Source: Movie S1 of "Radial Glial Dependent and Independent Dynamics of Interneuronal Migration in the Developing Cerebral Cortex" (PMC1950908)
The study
The authors film interneurons and radial glia together in living slices of embryonic mouse cortex, and examine how interneurons move through the cerebral wall and whether radial glia have any bearing on that movement.

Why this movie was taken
It looks at the marginal zone, near the outer surface of the cortex, where interneurons meet radial glial endfeet. The slice (200 µm, coronal) is from an embryonic day 16 Dlx5/6-cre-IRES-EGFP mouse, in which interneurons generated in the ganglionic eminence express EGFP (green). The cortex was electroporated with BLBP promoter-DsRed2, which labels multiple, but not all, radial glia (red). Single panel, confocal, 20× objective. The yellow arrowhead marks the area of interest; the cyan asterisk marks one neuron to follow. The movie has 96 frames covering 9.4 h, so about 6 min per frame if evenly spaced; no clock or scale bar is visible in the frames supplied.

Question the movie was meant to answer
What do migrating interneurons and radial glial endfeet each do before, during and after they meet in the marginal zone?

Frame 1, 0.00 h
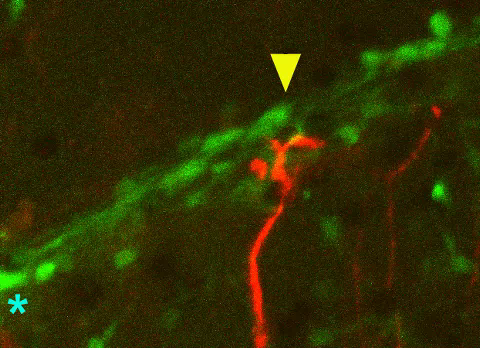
Interneurons born in the ganglionic eminence travel through the marginal zone as a tangential stream, crossing the outer ends of radial glia that span the cortical wall. Each interneuron typically extends a leading process, then pulls its nucleus forward in steps; in other work, meningeal CXCL12 helps hold such cells in this layer. Radial glia, the progenitors and scaffold of the cortex, normally branch near the pia and anchor endfeet on its basement membrane. The experiment asks whether these endfeet are passive obstacles or whether the two cell types change each other's behaviour when they meet.

At the start, EGFP-expressing interneurons form a loose band, many with elongated bodies aligned along it, as expected of tangential migrants, although one frame cannot give their direction. One strongly DsRed2-labelled radial glial fibre climbs to the band and splits into short, thick branches, with a rounded swelling beside them that is probably another branch of the same endfoot. Several interneurons already lie next to this arbor, and the signals overlap on one branch, which may mean contact or merely cells stacked in depth. The asterisked neuron is still far along the band, so its encounter has not begun. Many unlabelled glia probably fill the intervening space.

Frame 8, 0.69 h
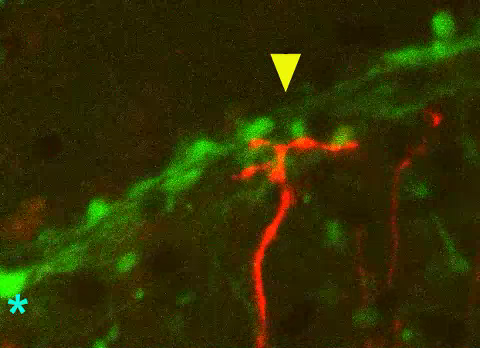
The radial glial endfoot is actively remodelling while its supporting fibre stays almost in place, so this is local growth rather than the whole cell shifting. By 0.69 h the branch pointing away from the asterisked neuron nearly doubles in length, and from about 0.4 h its tip overlaps an interneuron that had itself shifted a little under half its width toward the branch before stopping. Both cells therefore close the gap, the glial process doing more of it, although the overlap alone cannot prove contact; the branch then grows on past the neuron. On the opposite side, the rounded swelling stretches into a thin branch joined to the stem, supporting its earlier reading as part of this arbor. Such rapid reshaping probably depends on actin; whether nearby interneurons trigger it or it is spontaneous remains open.

Interneurons beside the arbor shift modestly toward the asterisk, whereas those farther along the band appear to advance the opposite way, so the stream may be bidirectional. The asterisked neuron has barely moved, making these glial changes a pre-encounter baseline for that cell.

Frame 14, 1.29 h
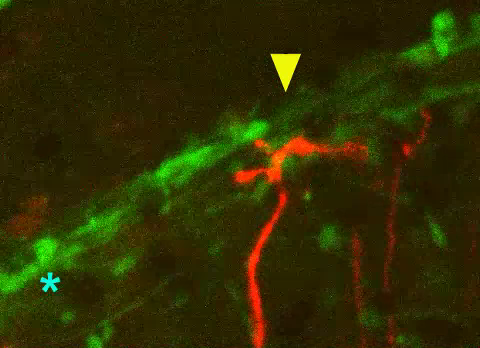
The asterisked interneuron has begun its approach, moving in a step rather than a glide. Its bright EGFP-filled body first stretches along the band, then between about 0.8 and 0.9 h it separates from a second interneuron that had overlapped it at the edge, ending roughly a cell length ahead. For the next 0.4 h it advances little and rounds up, still well short of the labelled arbor. This stretch, jump and pause fits nucleokinesis, in which the nucleus is probably moved by microtubule pulling and rear myosin contraction while the leading process explores. Its leading process cannot be separated from neighbouring cells.

The glial endfoot keeps remodelling before this neuron arrives: the branch pointing away lengthens slightly and thins at its tip, the opposite lower branch thickens, and the upper one narrows. Late in the interval, two rounded interneurons beside the arbor fade from view, so they have moved away or left the optical plane; the glial branch that overlapped one of them remains extended.

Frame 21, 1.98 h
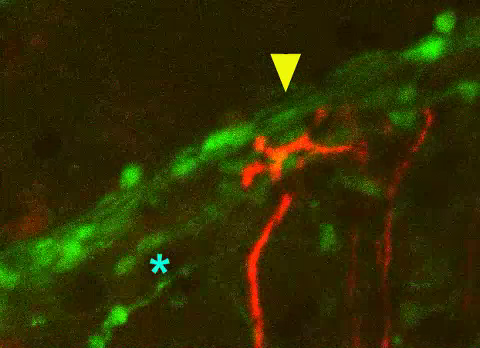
The asterisked interneuron makes its longest advance so far, again by stalling and then jumping. It stays near a cluster of EGFP-positive neighbours until about 1.6 h; by 1.8 h its stretched body overlaps a dimmer, nearly stationary interneuron on the deeper edge of the stream. It has passed that cell by 1.98 h but is much fainter, probably because it shifted in depth, and is still short of the arbor. Below it, another interneuron shows the sequence more clearly: a long leading process becomes prominent first, then the soma moves forward into it. A rounded neuron in the band shifts back by only about half its width and then stalls, too little to show reverse traffic.

The glial endfoot both retracts and grows: its lower branch shortens into a thick hook, while a new sprout reaches into the stream. As that happens, another elongated interneuron draws alongside the upper branch. Close apposition could trigger this remodelling, but similar changes occurred earlier, so spontaneous exploration remains equally plausible.

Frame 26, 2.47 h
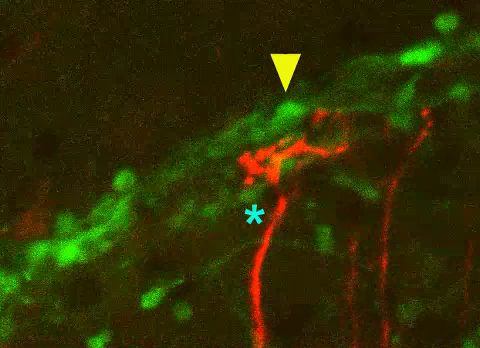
The asterisked interneuron now closes the gap and reaches the labelled endfoot. Its dim soma elongates from about 2.2 h, a thin leading process points toward the junction of stem and arbor by 2.37 h, and the soma then jumps to just beneath the lower branch by 2.47 h. The leading process therefore probably explores the endfoot before the nucleus arrives, though touch cannot be resolved here.

The glial side facing this neuron is already reorganising: from about 2.3 h its sprout and hook become a cluster of short knobs, and the hook shrinks as the soma arrives. The opposite branch loses its faint tip. Contact by the fine process could drive this, but earlier spontaneous remodelling keeps that open.

A bright interneuron probably passed the upper branch by 2.2 h, then stalled. The deeper neuron advances toward a swelling in its leading process; in other work, such swellings hold the centrosome and precede nucleokinesis.

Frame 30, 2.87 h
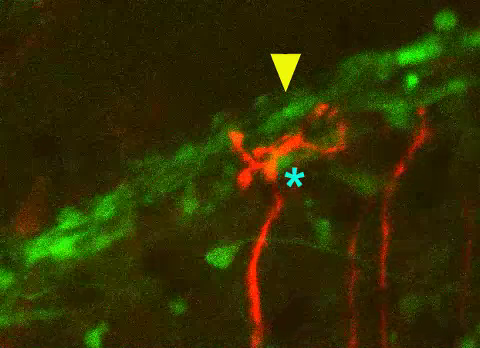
The asterisked interneuron now appears to cross the labelled glial stem, passing just beneath its arbor. Its dim soma stretches toward the stem until 2.57 h. By 2.77 h the near side has emptied, while the EGFP patch in the crook beyond, already present before this neuron arrived, has spread back over the stem and gained about a third in area. That timing fits a soma squeezing through to lie beside a second EGFP-positive cell already in the crook. Separate outlines are not resolved there, so a shift in depth could still contribute.

The endfoot reorganises on the side the neuron has just left: its knobs separate into a fork, one bulb-tipped arm extending toward the pia and the other pointing deeper. Contact may have promoted this, but branching began before the soma crossed.

The deeper interneuron advances in two jumps around a pause, appearing briefly bilobed at 2.67 h before rounding into a teardrop, probably as its nucleus squeezes forward. Its leading process already spans the glial shaft, which shows no obvious local response, so remodelling is concentrated at the endfoot.

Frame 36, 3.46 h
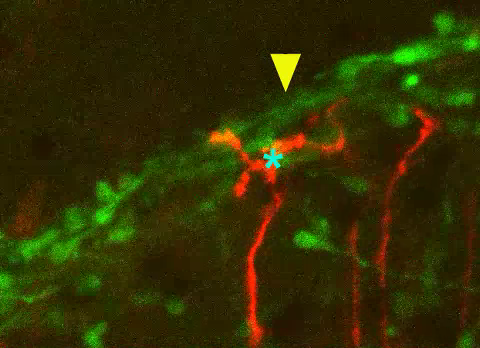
The asterisked interneuron pauses at the endfoot, then changes course. It sits in the crook between stem and branch until about 3.27 h, stretches and brightens along the branch by 3.36 h, and in the next frame the crook dims while bright EGFP on the pial side reaches about twice its area at 3.17 h. It probably slipped past the branch, leaving a second, smaller EGFP-positive cell in the crook, though a change in depth could contribute. The pause suggests that its leading process was choosing a new path.

The endfoot's pial arm meanwhile extends to an interneuron at its tip, and their signals overlap from 3.07 h onward. A three-dimensional view from the same study, close to 3.17 h, places the tip and that neuron at the same depth within its coarse axial resolution, so contact is likely. The tip broadens by 3.46 h, while the deeper arm lengthens and the distal upper branches thin. A neighbouring radial glial fibre also forks at its tip, so remodelling is not unique to one cell.

The deeper interneuron stretches and crosses the glial shaft between 3.07 and 3.27 h, following its leading process, then slows beside another neuron. The same view sets its soma to one side of the shaft in depth, so it passes alongside; the shaft neither blocks nor redirects it.

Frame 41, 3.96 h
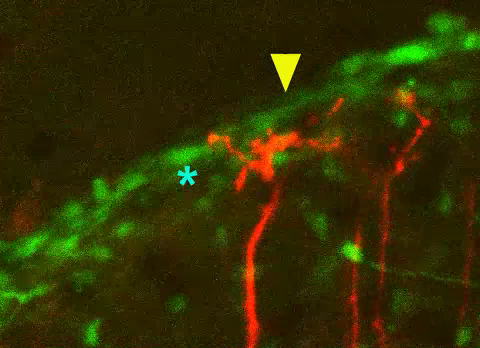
The asterisked interneuron now reverses and leaves the endfoot toward the side it came from. Until 3.66 h it lingers between the branches. At 3.76 h its signal overlaps the base of the pial arm, with an EGFP-positive streak already beyond; by 3.86 h a bright, elongated soma lies there, and it keeps moving away. A new leading process probably formed before the nucleus followed, making the pause a period of repolarisation. Glial contact may have triggered this, but a meningeal cue or spontaneous turning could also do so. The EGFP patch that stays in the crook is no larger than it was before this neuron arrived, so it is probably a second cell, and its shrinkage fits the asterisked soma having been there and left.

The endfoot sprouts short knobs into the vacated space from 3.76 h, while its pial arm thins. A neighbouring radial glial tip extends and overlaps another interneuron by 3.96 h.

The deeper interneuron, led by a long process spanning several shafts, accelerates after 3.66 h and rounds up at the next fibre without turning, so deflection is not inevitable.

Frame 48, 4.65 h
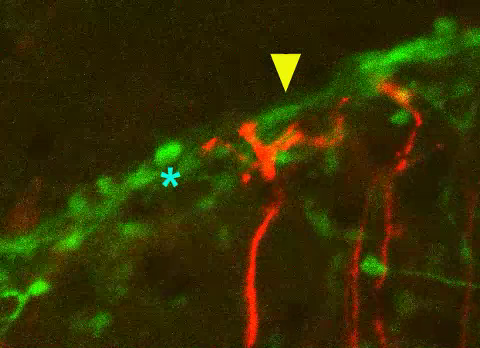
The asterisked interneuron finishes its retreat and pauses again. Its stretched soma rounds up by 4.06 h, separates from the tip of the glial pial arm and moves only a short distance further by 4.35 h, then nearly stalls. This fits the end of a nuclear step, with the contact, if there was one, now released.

As the neuron withdraws, the endfoot redistributes its branches. The pial arm becomes discontinuous and the deeper arm shrinks to a knob, while a nearby sprout thickens and by 4.35 h forms a stout, bulb-tipped arm toward the pia, beside another elongated interneuron. Actin-driven growth and retraction probably occur together; the isolated beads may still be joined by threads too thin or out of plane to see. A neighbouring glial tip also extends into the interneuron stream.

The deeper interneuron lingers at its fibre until 4.16 h, then squeezes past and rounds up at the next by 4.65 h, still following its leading process. Crossing fibres may slow it, but they do not turn it.

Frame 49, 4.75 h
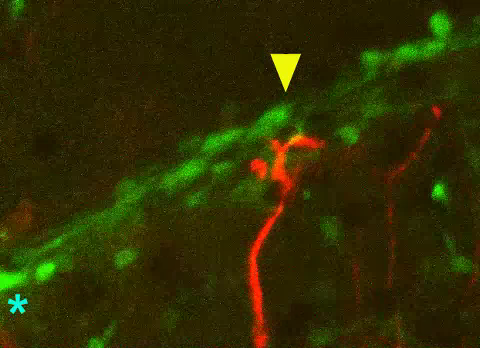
The cells did not make this change between two consecutive frames: the sequence has restarted at its opening state. The asterisked interneuron is again far along the stream, the radial glial arbor has regained its compact branches with a separate rounded swelling and one branch overlapping EGFP signal, and the deeper interneuron that crossed several fibres is gone. Hours of migration and branch growth could not reverse together this fast, so this is not retraction, retreat or a new encounter.

The return does allow a before-and-after comparison. By the end, the endfoot had spread much wider and sent an arm toward the pia, while its supporting shaft kept nearly the same position, so the plasticity was concentrated at the glial tip. The asterisked interneuron ended on its approach side after reaching the endfoot, so its turn was lasting within the recorded sequence. If the stated 9.4 h is one pass, frames lie about 12 min apart, close to the 13 min or so in another endfoot recording from this study, and the labelled times should be doubled and earlier speeds halved.

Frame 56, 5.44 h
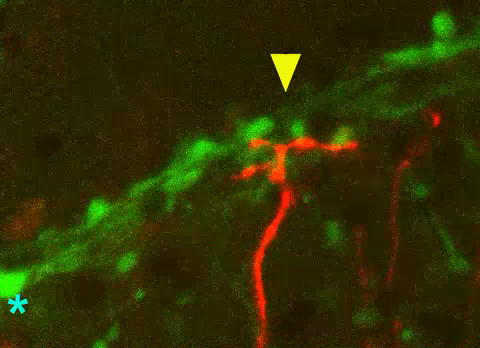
The same opening events now repeat, so this is a replay and not a second bout of endfoot growth; it gives no independent evidence that glia respond this way twice. If the 9.4 h describes one pass, the real intervals are about double those labelled and the earlier speeds are halved.

Seen again, the glial branches behave independently, which suggests local control of actin in each. On the approach side, the swelling lengthens first, into a thick process by 4.95 h, then thins and shows a beaded link to the stem from 5.34 h. The upper branch briefly arches at 4.85 h, then shortens to a knob. The opposite branch extends more steadily, overlaps a nearly stationary interneuron by about 5.15 h and keeps growing past it. That overlap therefore does not stop growth, although depth may separate the cells.

The asterisked interneuron is still far away, so it cannot have triggered this remodelling by soma contact; neighbouring interneurons or spontaneous activity remain possible.

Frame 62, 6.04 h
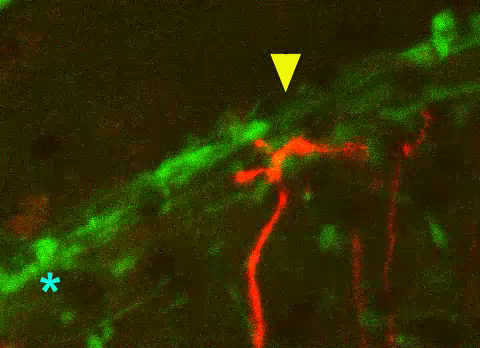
This is the same first step of the asterisked interneuron, replayed, so it adds detail rather than a second example. Its soma stretches by 5.54 h, separates from the neuron behind it by 5.64 h, and rounds up by 5.84 h, slightly toward the pia. It then barely moves while the trailing neuron stretches along the same path. Stretching before displacement and rounding afterward again fit nucleokinesis. Farther ahead, an interneuron elongates and shifts the opposite way, so cells sharing the stream follow different polarities.

Between the labelled glial fibres, a deeper interneuron moves obliquely toward the pia: its soma advances into its long leading process, becoming a compact spindle by 5.84 h. Some interneurons therefore probably move toward the marginal zone as well as along it.

At the endfoot, the two adjacent rounded interneurons fade one after the other, by 5.94 and 6.04 h. The outward glial branch stays extended, so keeping its length does not require those neighbours to remain visibly beside it.

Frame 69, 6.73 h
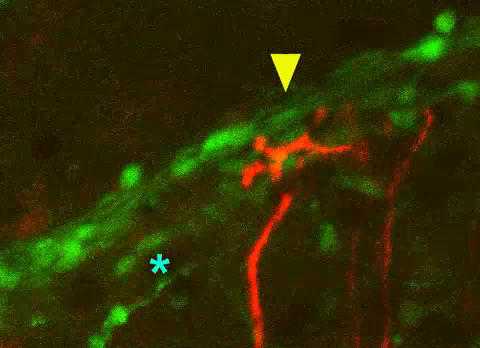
The replay resolves the asterisked interneuron's long advance. It stays compact beside its neighbours until 6.33 h, then by 6.53 h its soma has left them, trailing a tapered rear that is gone by 6.63 h. By 6.73 h it is ahead of the dim interneuron it had overlapped. Withdrawal of the rear after the soma moves fits actomyosin contraction behind the nucleus. The deeper interneuron's leading process is already extended before its soma moves into it at 6.73 h.

Between the labelled fibres, the interneuron that was heading obliquely toward the pia probably reaches a glial shaft by 6.23 h, stretches across it by 6.33 h, and lies on the arbor side by 6.53 h on a more tangential course. The shaft may guide such a turn, but one cell cannot show that.

The endfoot's new pial sprout appears by 6.53 h, as neighbouring interneurons pass alongside but before the asterisked soma arrives.

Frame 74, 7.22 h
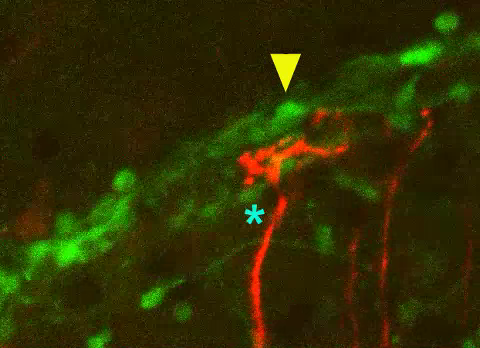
The replay clarifies how the asterisked interneuron reaches the endfoot: it passes a dim, nearly stationary interneuron lying in its path. Its soma moves forward by 6.93 h and overlaps that cell at 7.03–7.12 h, while a tapered leading process points toward the stem-arbor junction. By 7.22 h faint EGFP lies under the lower branch and the stationary cell reappears behind, so the earlier "jump" is plausible but rests partly on the asterisk.

The glial sprout and hook are already breaking into knobs by 7.03 h, before that process is clear. A finer, unseen process could have triggered this, but a bright interneuron had also swept past the upper branch between 6.83 and 6.93 h, so the asterisked soma is not needed to start it.

In the deeper interneuron, the leading-process swelling stays almost fixed while the soma closes on it in steps, becoming a spindle by 7.22 h. This supports two-stroke nucleokinesis; its leading process already crosses the glial shaft.

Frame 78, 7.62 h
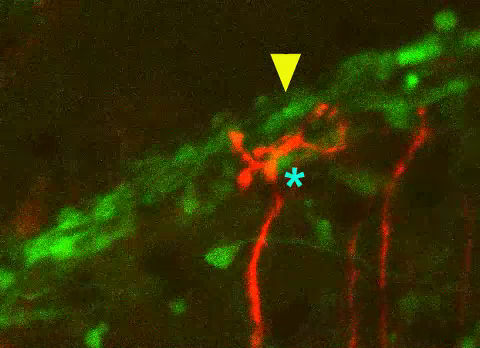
The replay supports the asterisked interneuron's passage beneath the arbor. EGFP signal lies against the near side of the stem at 7.32 h, shrinks by 7.42 h and is gone by 7.52 h. As it goes, the EGFP patch in the crook brightens and spreads back over the stem, gaining about a third in bright area by 7.52 h and holding it at 7.62 h. Loss on one side with gain on the other fits a soma squeezing past the stem to join a cell already in the crook. The two cells are not separable there, so a change in depth remains possible.

The endfoot resolves its knobs into a fork. They separate by 7.42 h, while the deeper one swells and the outer one then lengthens toward the pia, ending as a bulb-tipped arm by 7.62 h. Most of this extension follows the loss of near-side EGFP, so freed space or recent contact could promote it, though branching was already under way.

In the deeper interneuron, a smaller lobe trails the main soma at 7.42 h and has merged into a teardrop by 7.52 h. This fits rear contraction delivering cytoplasm or nucleus forward, before a further jump by 7.62 h.

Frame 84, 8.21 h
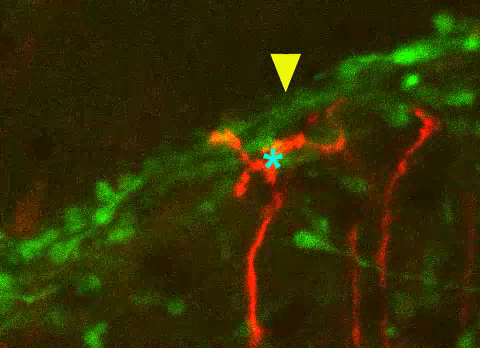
The replay strengthens the case that the asterisked interneuron rests in the crook of the endfoot before leaving across a branch. The enlarged EGFP patch there stays compact until about 7.82 h, then lengthens along the branch and is brightest at 8.11 h. By 8.21 h most of it has faded and EGFP lies on the pial side, with a dim remnant left behind. Stretching before this sudden transfer fits a soma squeezing past the branch, while the remnant is probably the second cell that was in the crook already; a shift in depth could contribute.

The glial pial arm bends outward onto an elongated interneuron by 7.82 h. Its tip stays overlapped while EGFP shifts from the outer toward the inner side, so the interneuron probably slides past a persistent contact. The arm behind the tip narrows, consistent with stretching or thinning.

The deeper interneuron elongates against the shaft at 7.82 h, straddles it at 7.92 h, clears it by 8.01 h, then slows. The shaft does not bend visibly, suggesting passage alongside it.

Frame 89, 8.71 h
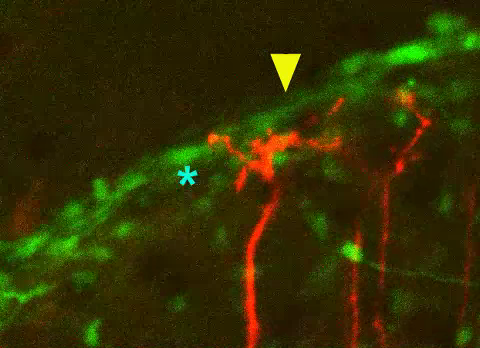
The replay supports the order proposed for the asterisked interneuron's reversal: front first, soma second. EGFP stays between the branches until 8.41 h. At 8.51 h a compact patch overlaps the base of the pial arm while a thin streak already lies beyond it, and by 8.61 h a bright, elongated soma fills the streak's position. This fits nucleokinesis into a new leading process, though the streak could be the neuron that was beside the arm's tip. The EGFP patch that persists in the crook is back to no more than its size before the encounter, as expected if the asterisked cell has left and a second cell remains.

The endfoot sprouts a pial knob at 8.51 h, as the soma slips out, so vacated space or released contact may permit growth. The pial arm stays extended but thin, and its tip loses most of its EGFP overlap.

The deeper interneuron parts from a dim companion after 8.41 h, stretches by 8.61 h, then rounds up at the next shaft. Its long leading process already spans further fibres, so the path is explored well before the soma arrives.

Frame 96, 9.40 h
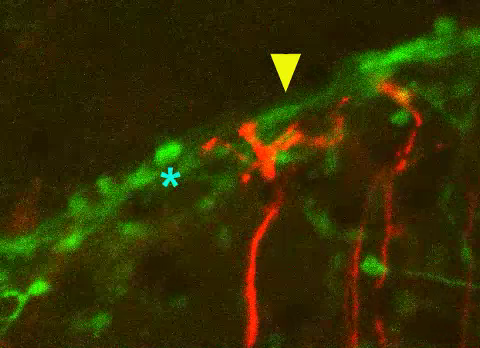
The replay shows the asterisked interneuron disengaging by moving away, not because the glia withdraws. Its stretched soma rounds up and parts from the tip of the pial arm by 8.81 h, drifts further until 9.10 h, then nearly stalls, as at the end of a nuclear step. The glial tip stays almost in place while the arm behind it thins into beads, perhaps joined by threads too fine to see.

The endfoot then shifts its growth. A stub broadens by 8.91 h and becomes a stout, bulb-tipped pial arm by 9.10 h, as the deeper arm shrinks to a knob. Growth following release is compatible with a contact effect, but spontaneous remodelling remains possible. A neighbouring glial tip lengthens into the stream.

The deeper interneuron waits at its fibre until 8.91 h, becomes wedge-shaped as it passes, and rounds up at the next by 9.40 h. Glia therefore may slow an interneuron without turning it; whether the endfoot caused the asterisked cell's reversal remains unproven.

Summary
Interneurons move through the marginal zone by extending a leading process, then advancing the soma in steps. Radial glia span their path with stable shafts and mobile endfeet. The sequence restarts at 4.75 h and repeats frame for frame, so this is one encounter shown twice. If one pass lasts 9.4 h, frames are about 12 min apart and labelled intervals should be doubled.

In the first pass, the endfoot remodels by 0.69 h, before the asterisked interneuron approaches. This cell advances in stretch-and-round steps and reaches the arbor's near side by 2.47 h. It probably crosses beneath the arbor by 2.77 h: EGFP empties from the near side as the patch beyond gains about a third in area. It pauses there beside what is probably a second cell, slips to the pial side by 3.46 h, emerges on its approach side by 3.86 h and has withdrawn by 4.65 h. The endfoot meanwhile forks and sends an arm about one and a half soma lengths toward the approach side and pia. A deeper interneuron crosses several shafts, slowing at some without turning.

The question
The movie answers partly. Before meeting, the interneuron advances stepwise while the endfoot already extends and retracts branches (0.00–1.98 h). During the encounter, the neuron reaches the arbor, probably crosses and pauses, as endfoot knobs become forked arms (2.47–3.46 h; replayed 7.22–8.21 h). Afterwards the neuron reverses and rests back along its approach side, while the endfoot keeps sprouting, including a stout pial arm (3.76–4.65 h; replayed 8.51–9.40 h). The encounter is accompanied by a new direction of glial growth but not by faster remodelling: about 24% of the endfoot's outline changes per frame before the approach, 22% during it and the encounter, and 20% afterwards. A companion three-dimensional view near 3.17 h puts the pial arm's tip and another interneuron at the same depth, so contact there is likely. Whether contact causes either cell's change is not shown: depth is coarse, remodelling starts beforehand, and one tracked neuron is one example.

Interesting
1. The endfoot's branches grow and retract independently while its shaft stays nearly still. This suggests locally controlled actin. I am confident of the behaviour, not the mechanism. In other work, loss of the non-muscle myosin Myh9 from radial glia reduces endfoot branching and the fraction of interneurons touching the basement membrane [PMC9974137], so this machinery can matter to both cells. Membrane-targeted and F-actin reporters, with local actin inhibition, could test it; slices depleted of interneurons would show whether remodelling is spontaneous.

2. The asterisked neuron reverses at an endfoot, whereas the deeper one crosses shafts without turning. In another recording from this study an interneuron turns toward an endfoot and lingers among its branches, so endfoot encounters have more than one outcome. In a further one, an interneuron turns back along the marginal zone with no glia labelled, so reversal cannot be credited to the endfoot from timing alone. Endfeet may carry different adhesion or guidance cues, or the pial surroundings may matter. Confidence is low. Scoring many encounters in fast 3D imaging, then ablating single endfeet or shafts, would separate these.

3. From about 4.1 h (replayed from 9.0 h), an interneuron on the deeper edge of the approach side shows a forked process pointing away from the endfoot, and both branches persist to the end. In other work, choosing between leading-process branches steers interneurons. I am moderately sure of the branching; depth overlap could mimic it, and no turn is seen. Sparse labelling with centrosome tracking could test whether branch choice predicts direction.

